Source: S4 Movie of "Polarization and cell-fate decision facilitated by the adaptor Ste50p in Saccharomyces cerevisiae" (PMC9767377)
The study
The authors expose Saccharomyces cerevisiae cells to mating pheromone (α-factor), which can make them arrest in G1 and grow a mating projection called a shmoo. With no mating partner present, they follow single cells by time-lapse microscopy and ask where the signalling adaptor Ste50p is, and how much of it there is, while cells respond.

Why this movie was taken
It is one of several single-cell movies used to follow where Ste50p is in the cell during the pheromone response. The strain used in the study is ste50Δ bar1Δ carrying GFP-tagged STE50 on a low-copy centromere plasmid under its natural promoter. The layout appears to be the same cell twice: GFP fluorescence in greyscale on the left (brighter means more Ste50-GFP) and DIC on the right, showing cell shape. The file has 12 frames. The paper gives 10 min intervals for this type of experiment; no clock or scale bar is visible in the frames seen, and the time since pheromone addition and the dose are not stated for this movie.

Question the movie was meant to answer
How is Ste50-GFP distributed in the cell over time, and how, if at all, does this relate to changes in cell shape?

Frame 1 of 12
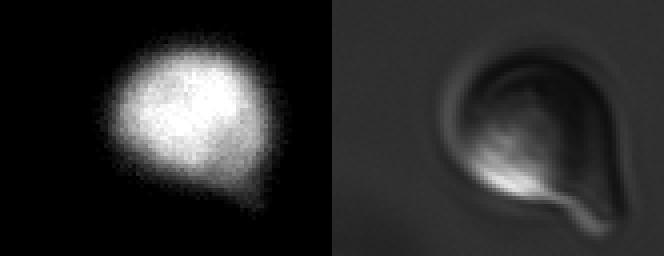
This budding yeast cell has already polarised: a rounded body tapers into one narrow projection, the shmoo, so pheromone signalling had probably been running for some time before this first frame. In yeast generally, α-factor binds the receptor Ste2, and the freed Gβγ recruits the scaffold Ste5 and activates Ste20, which works with Cdc42 at the membrane. Ste20 then switches on the kinase cascade Ste11, Ste7, Fus3/Kss1, which drives G1 arrest and mating genes, while Cdc42 directs actin and secretion to one site, where new wall and membrane build the projection. Ste50 binds Ste11 and helps bring it to the membrane, where Ste20 can activate it. Without Bar1, the cell cannot destroy α-factor with that protease, so the stimulus lasts.

Since the chromosomal gene is deleted, Ste50-GFP should be the cell's only Ste50, and the movie asks where it goes as shape changes. Now it fills much of the body and fades toward the projection, with no patch at the tip. The thin projection holds little cytoplasm, so the fading need not mean exclusion. A dimmer zone near its base could be a vacuole or thinner cytoplasm. The body signal is near saturation, which could hide finer structure.

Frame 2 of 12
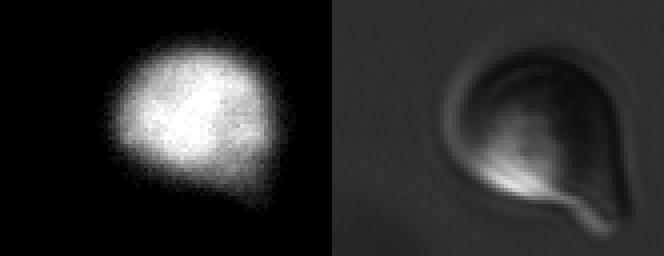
The cell has rearranged its interior while its old projection stays as it was, but the end opposite the projection may have begun to move outward. Measured from the projection, the DIC edge there has advanced by about 1.5% of the body's length, close to the smallest change this movie can show, and Ste50-GFP does not clearly confirm it yet. The interval is about 10 min if the paper's timing applies.

Ste50-GFP has shifted within the body. The side above the projection, among the brightest regions before, is now dimmer and mottled, while the strongest signal runs through the middle toward the opposite lower side. A soluble protein should spread across a yeast cell within seconds, so a slow shift like this probably reflects organelles such as vacuoles moving and displacing cytoplasm. A small focus change or Ste50 binding to something could also contribute. The dim area no longer sits only at the projection base, which weakens thin cytoplasm as its sole cause.

Ste50-GFP still forms no patch at the projection tip, though a small membrane-bound pool could go undetected. Near-saturation prevents judging whether its total amount changed.

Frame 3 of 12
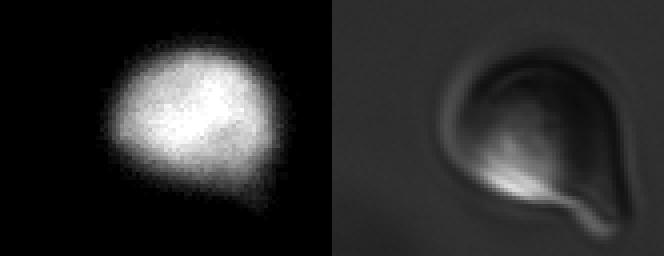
The cell is slowly extending at the end opposite its projection while the old projection holds still. Relative to the projection, the DIC edge there has moved out again, by nearly 3% of the body's length over two intervals (about 20 min if the paper's timing applies), and the Ste50-GFP edge has now moved the same way by about 2%. Agreement between the two views makes polarised growth there plausible, though a slight roll of the cell could still mimic so small a change.

Ste50-GFP has drawn back from the lower flank beside the projection and is now concentrated in a narrower oblique band across the body, between a dimmer zone on the side away from the projection and another near its base. Two dim zones with a band between them fit cytoplasm squeezed between organelles that exclude Ste50. The far one could be a vacuole. The one near the base could be a vacuole or the nucleus, which microtubules draw toward the shmoo in other pheromone-treated cells. No organelle marker is present, and a small focus shift could alter the pattern too.

The old projection remains faint, without a tip patch, and Ste50 shows no clear patch at the extending end, so the band is not a sign of Ste50 being sent to the site of growth.

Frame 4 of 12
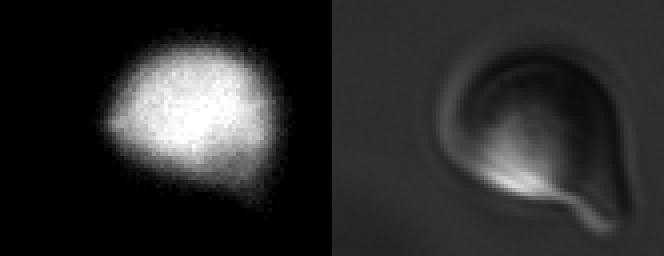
The cell continues to extend opposite its projection, and Ste50 now reaches into that end as a small point. The DIC edge there lies about 4% of the body's length farther out than in the first frame, relative to the projection, and the Ste50-GFP edge has moved by a similar amount. DIC still shows a smooth, rounded end rather than a distinct bulge. The point is the strongest local concentration along the cell's edge, so it could be a cortical accumulation of Ste50 at a new polarity site. It follows the first outward movement rather than preceding it, so cytoplasm filling an early bulge or a focus effect could also produce it. Persistence would help separate these.

Elsewhere, cytoplasmic Ste50 spreads back into territory it had left. The dim zone on the side away from the projection has largely filled in, so the oblique band has become a broad bright mass. If an organelle made that zone, it has moved, changed shape or left the focal plane, so a large, fixed vacuole there now looks less likely. The dim zone near the projection base persists and is better defined, as expected for thinner cytoplasm or a longer-lasting organelle there.

The existing projection has not visibly grown, and its tip still shows no patch.

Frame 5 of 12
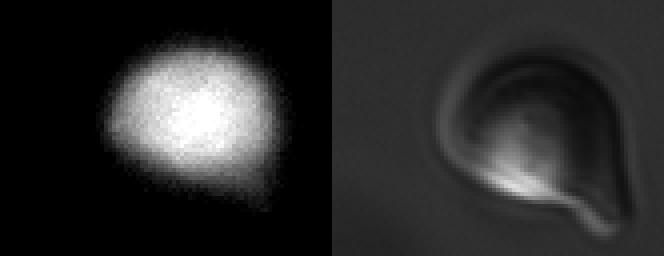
Cytoplasmic Ste50 has settled into a more centred, rounded distribution while the end opposite the projection keeps its slow advance. Ste50-GFP is now strongest mid-body and falls off smoothly toward the edges. Signal has spread into part of the dim zone near the projection base, while the flank above the projection has dimmed somewhat. A diffuse protein would look like this where the cell is thickest, if widefield imaging collects light through its depth, so organelles probably interrupt the cytoplasm less here than before. The partial filling weakens the idea of a fixed organelle at the base. Nuclear enrichment cannot be excluded without a marker, nor can a focus shift.

The point opposite the projection has blunted, so any accumulation of Ste50 there was brief or has weakened. Its fading does not mean the site was abandoned: relative to the projection, the DIC edge at this end has moved out slightly again, to about 5% of the body's length beyond its starting place, and the Ste50-GFP edge has held the ground gained. The end is still broadly rounded, so the extension remains shallow. The old projection has not measurably lengthened, and Ste50 still forms no patch at its tip.

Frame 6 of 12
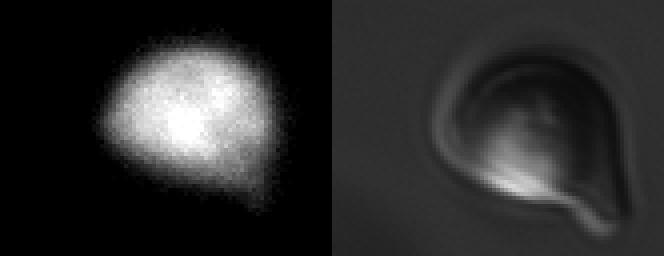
Organelles are probably dividing the cytoplasm again. Ste50-GFP has lost its smooth central peak and split into a main bright region, now on the lower side of the body and farther from the projection, and a weaker lobe toward the upper flank, with a dimmer gap between them. DIC now shows a small structure near mid-body, roughly where the gap lies. A vesicle or vacuole edge moving into focus could produce both, though the alignment of the two views is only approximate.

The dim zone near the projection base has also returned, so a mobile organelle there that shifts or changes shape remains plausible. A focus shift is still possible.

Meanwhile the end opposite the projection keeps advancing. It is becoming slightly pointed, and in both DIC and Ste50-GFP it now lies more than 6% of the body's length beyond its position in the first frame, relative to the projection. Steady movement in one direction, in two views, makes growth at a second polarity site more likely than drift or focus. Ste50-GFP fills the end without a distinct patch. The old projection has not visibly lengthened and has no tip patch.

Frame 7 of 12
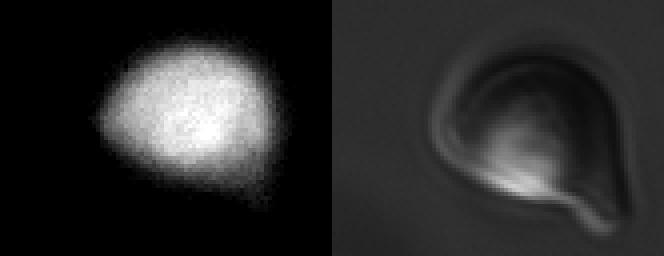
The cell is less divided inside than in the previous frame, and its end opposite the projection has become a blunt cone. Ste50-GFP has filled the gap between its two regions, and its peak has moved from the far side of the body to a place nearer the projection. The small DIC structure near the former gap has faded at the same time, which fits a vesicle or vacuole edge moving away or out of focus and letting cytoplasm back in. A focus change alone could also do both. Because the peak keeps relocating, a stable Ste50 binding site inside the body looks unlikely.

The projection base remains dim, and the old projection stays faint, with no tip patch. The peak's move toward that side is therefore not delivery of Ste50 to the old growth site.

Opposite the projection, the body now narrows in both DIC and Ste50-GFP, and its edge lies about 7.5% of the body's length beyond where it began, relative to the projection. Narrowing along with advance is what focused wall growth would produce, so a second polarity site is now the best explanation. Ste50 occupies the cone without a clear cortical patch. The old projection has not measurably lengthened.

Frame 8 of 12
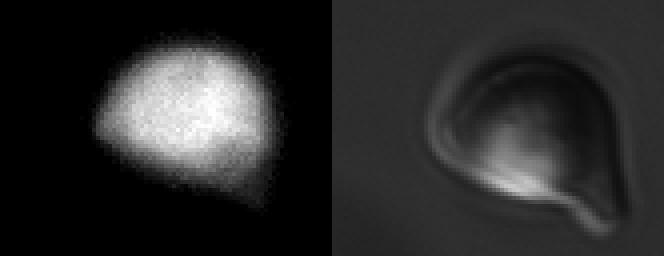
The cell is still growing at the end opposite its projection. Ste50-GFP and the DIC outline there both remain farther out than at the start, and the DIC edge has advanced again, to about 9% of the body's length beyond its first position, while the old projection stays put. A whole-cell drift cannot do this, and the unchanged shape of the projection and the flank above it makes rotation unlikely. At high α-factor in gradients, other yeast have been seen to abandon a first projection and make a second (PMC2586657). A move of Cdc42 polarity from the old shmoo to this end would fit, but no polarity marker reports it here.

Ste50-GFP fills this end without a patch that stands out from other parts of the edge, as expected if cytoplasm simply follows the wall outward. Its peak has moved away from the lower side toward the flank above the projection, and the dim zone at the projection base has a sharper upper border, probably an organelle excluding Ste50, though focus could contribute. The old projection has not visibly lengthened.

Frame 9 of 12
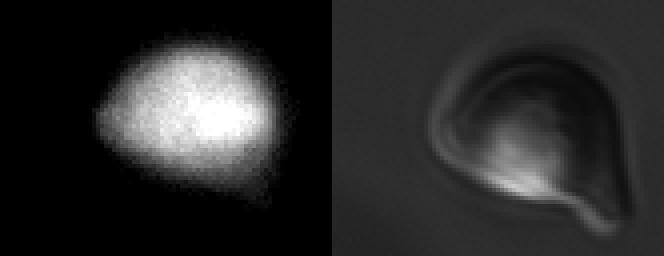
Ste50 has become much more concentrated on one side of the cell body, on the flank above the projection. The diffuse peak there has tightened into a compact, saturated region, while signal toward the opposite end and the projection base has weakened, so this looks like redistribution rather than a uniform rise. Free Ste50 should spread out within seconds, so this contrast probably needs either Ste50 held in a complex or compartment, or organelles confining thick cytoplasm there. Nuclear enrichment or a focus change remains possible.

The concentration approaches the cell edge but is too broad to be called a membrane patch. DIC shows no bulge beside it. If it marks a new polarity site, outgrowth on that flank should follow.

The end opposite the projection has kept the ground it gained. The whole cell has shifted slightly toward its projection side, which makes that edge seem to slip back, but relative to the projection it has moved out by about 0.5% of the body's length, too little to tell slow growth from a pause. Ste50-GFP in this end has dimmed although the end has not retracted, so a rise in local Ste50 does not accompany the extension here. The old projection still has no tip patch or clear lengthening.

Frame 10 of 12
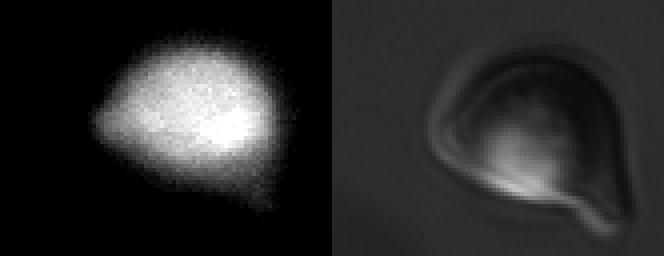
The cell keeps Ste50 concentrated on the same side of the body, the first time such a compact peak has clearly lasted from one frame to the next. A passing fluctuation is therefore less likely, and thick cytoplasm confined by organelles, or a complex or compartment holding Ste50, remains plausible. The nucleus, often positioned toward the shmoo in pheromone-treated yeast, is another candidate, but no marker identifies it.

The saturated Ste50-GFP region has shrunk and shifted slightly toward the projection base, while signal has partly recovered toward the opposite end. So the concentration is mobile or loosening, rather than fixed to one cortical site.

DIC shows no outgrowth beside it, so the new polarity site I considered in frame 9 gains no support. Growth is instead at the opposite end, far from this Ste50 peak: that end now lies about 10% of the body's length beyond its starting place in both DIC and Ste50-GFP, relative to the projection, and its tip has narrowed. The cell's main Ste50 concentration and its site of extension are therefore on opposite sides. The old projection has not measurably lengthened and its tip shows no Ste50 patch.

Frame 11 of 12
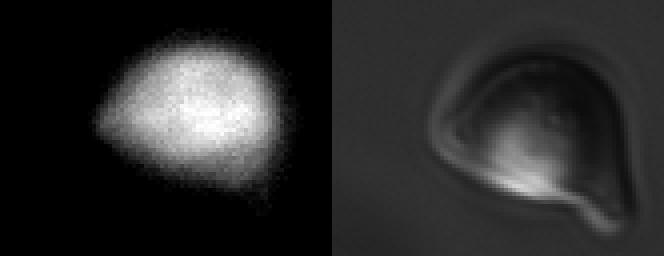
The cell has loosened its one-sided Ste50 concentration. The compact, saturated Ste50-GFP region has broken into a wider, patchier bright area that reaches back toward mid-body, while the flank it occupied has dimmed. Frame 10 therefore gave its persistence too much weight: it was clear for only two frames, which makes a stable complex or a fixed compartment less likely. Shifting organelles that reshape the thick cytoplasm remain the simpler guess. The nucleus could still contribute if it moved, and a focus change could soften the peak as well.

The projection base has dimmed overall and the old projection is even fainter, so the dispersing Ste50 is not going to the old tip. Total signal has also fallen a little, by about 5%, which bleaching, focus or some loss of Ste50 could explain. DIC shows no outgrowth where the peak had been.

The end opposite the projection stays pointed and has advanced again in DIC, to between 11 and 12% of the body's length beyond its first position. The whole cell has drifted the other way, which hides this step unless the projection is used as the reference. Ste50 has thus gathered on one flank and spread again while growth continued at the other end.

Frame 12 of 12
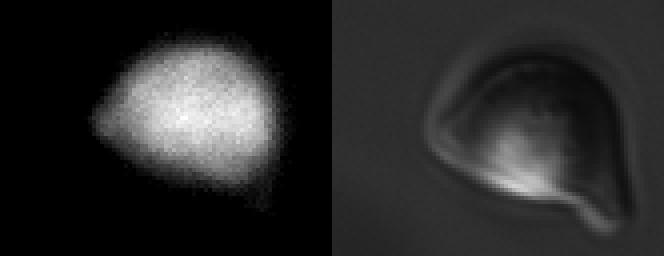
The cell's Ste50 is spreading more evenly through the cytoplasm. The saturated band of Ste50-GFP from the previous frame has mostly gone, leaving a broad, grainy plateau across mid-body, and signal has filled more of the dim zone near the projection base. The small mid-body structure in DIC has also faded, which fits organelles moving and letting cytoplasm mix, though a focus change could do both. The total signal has dropped by a further 4% or so, which could be bleaching, focus or some loss of Ste50.

The pointed end opposite the projection sits farther out, but most of that step is the whole cell drifting back; relative to the projection it has gained less than 1% of the body's length.

Across the movie, about 110 min if the paper's timing applies, this end has advanced by about 12% of the body's length and narrowed from a rounded pole to a blunt point, while the old projection has not clearly lengthened. The cell has probably begun a second projection. Ste50 gathered and dispersed inside the body meanwhile, with a small point at the growing end in frame 4 but no lasting patch there and none at the old tip. Because the first projection had already formed, the movie cannot show where Ste50 was when it emerged. Whether the internal shifts reflect Ste50 binding or only moving organelles remains open without a cytoplasmic reference marker.

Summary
In yeast, α-factor acts through Ste2 and Gβγ to recruit Ste5 and engage Ste20 and Cdc42 at the membrane. Ste50 helps bring Ste11 to Ste20, which starts the MAP kinase cascade, while Cdc42 directs growth to one site. Assuming 10 min intervals, this cell enters the movie (0 min) with one projection already built, and it does not clearly lengthen afterwards.

The end roughly opposite the projection slowly grows instead. Measured from the old projection, its edge moves out in small steps from the first intervals: about 3% of the body's length by 20 min (frame 3), 4% by 30 min (frame 4), 7.5% by 60 min (frame 7) and 12% by 110 min (frame 12). DIC and Ste50-GFP agree, and the rounded end narrows to a blunt point. The projection and the flank above it keep their shape, so drift does not explain this, and rotation is unlikely. The cell is probably starting a second projection. Meanwhile Ste50 shifts within the body, most compactly at 80 min (frame 9) on the flank above the projection.

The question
The movie answers partly. Ste50-GFP is mostly diffuse in the body, weak in the old projection and without a patch at its tip. At the growing end, a small Ste50-GFP point stands out in frame 4 and blunts by frame 5; afterwards signal fills the end without a patch that clearly exceeds other parts of the edge. DIC shows no distinct bulge in frame 4, but the edge had already begun to advance, so the movie does not show Ste50 arriving before growth. Ste50 may be briefly enriched where growth is under way, though cytoplasm entering an early bulge could look similar. In another movie of the study (S1), a cell with an old projection carries a stronger, longer-lasting Ste50 patch on its new outgrowth, which makes a weak patch here plausible but does not prove it. The body peak in frames 9 and 10 is followed by no outgrowth beside it. The movie cannot show Ste50 during the first projection's emergence or prove that Ste50 causes growth.

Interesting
1. The new growth lies nearly opposite the old projection. The cell may abandon one polarity site and choose a distant one, as yeast at high α-factor in gradients can do (PMC2586657), perhaps guided by bud-site cues, which set the shmoo site when high uniform pheromone saturates the receptors (PMC3718343), or by inhibition near the old site. I am fairly confident of the outgrowth but unsure of the cause. Imaging Ste50 with a Cdc42 or Bem1 reporter, with and without Rsr1, would test this.

2. Ste50 becomes compact on the flank above the projection in frames 9 and 10 and is spread out again by frame 12, while growth goes on at the other end. Moving vacuoles, the nucleus or a temporary Ste50 complex could explain it, as could focus. Confidence is low for any cause. Z-stacks with free cytoplasmic mCherry and vacuole and nuclear markers would separate these.

3. Total Ste50-GFP stays nearly level until frame 10, then falls by about 9% over the last two intervals; saturation in earlier frames could hide an earlier change. Ste50 may be lost during prolonged signalling, but bleaching or focus is equally possible, so confidence is low. Unsaturated imaging, a bleaching control and immunoblots over time would test it.

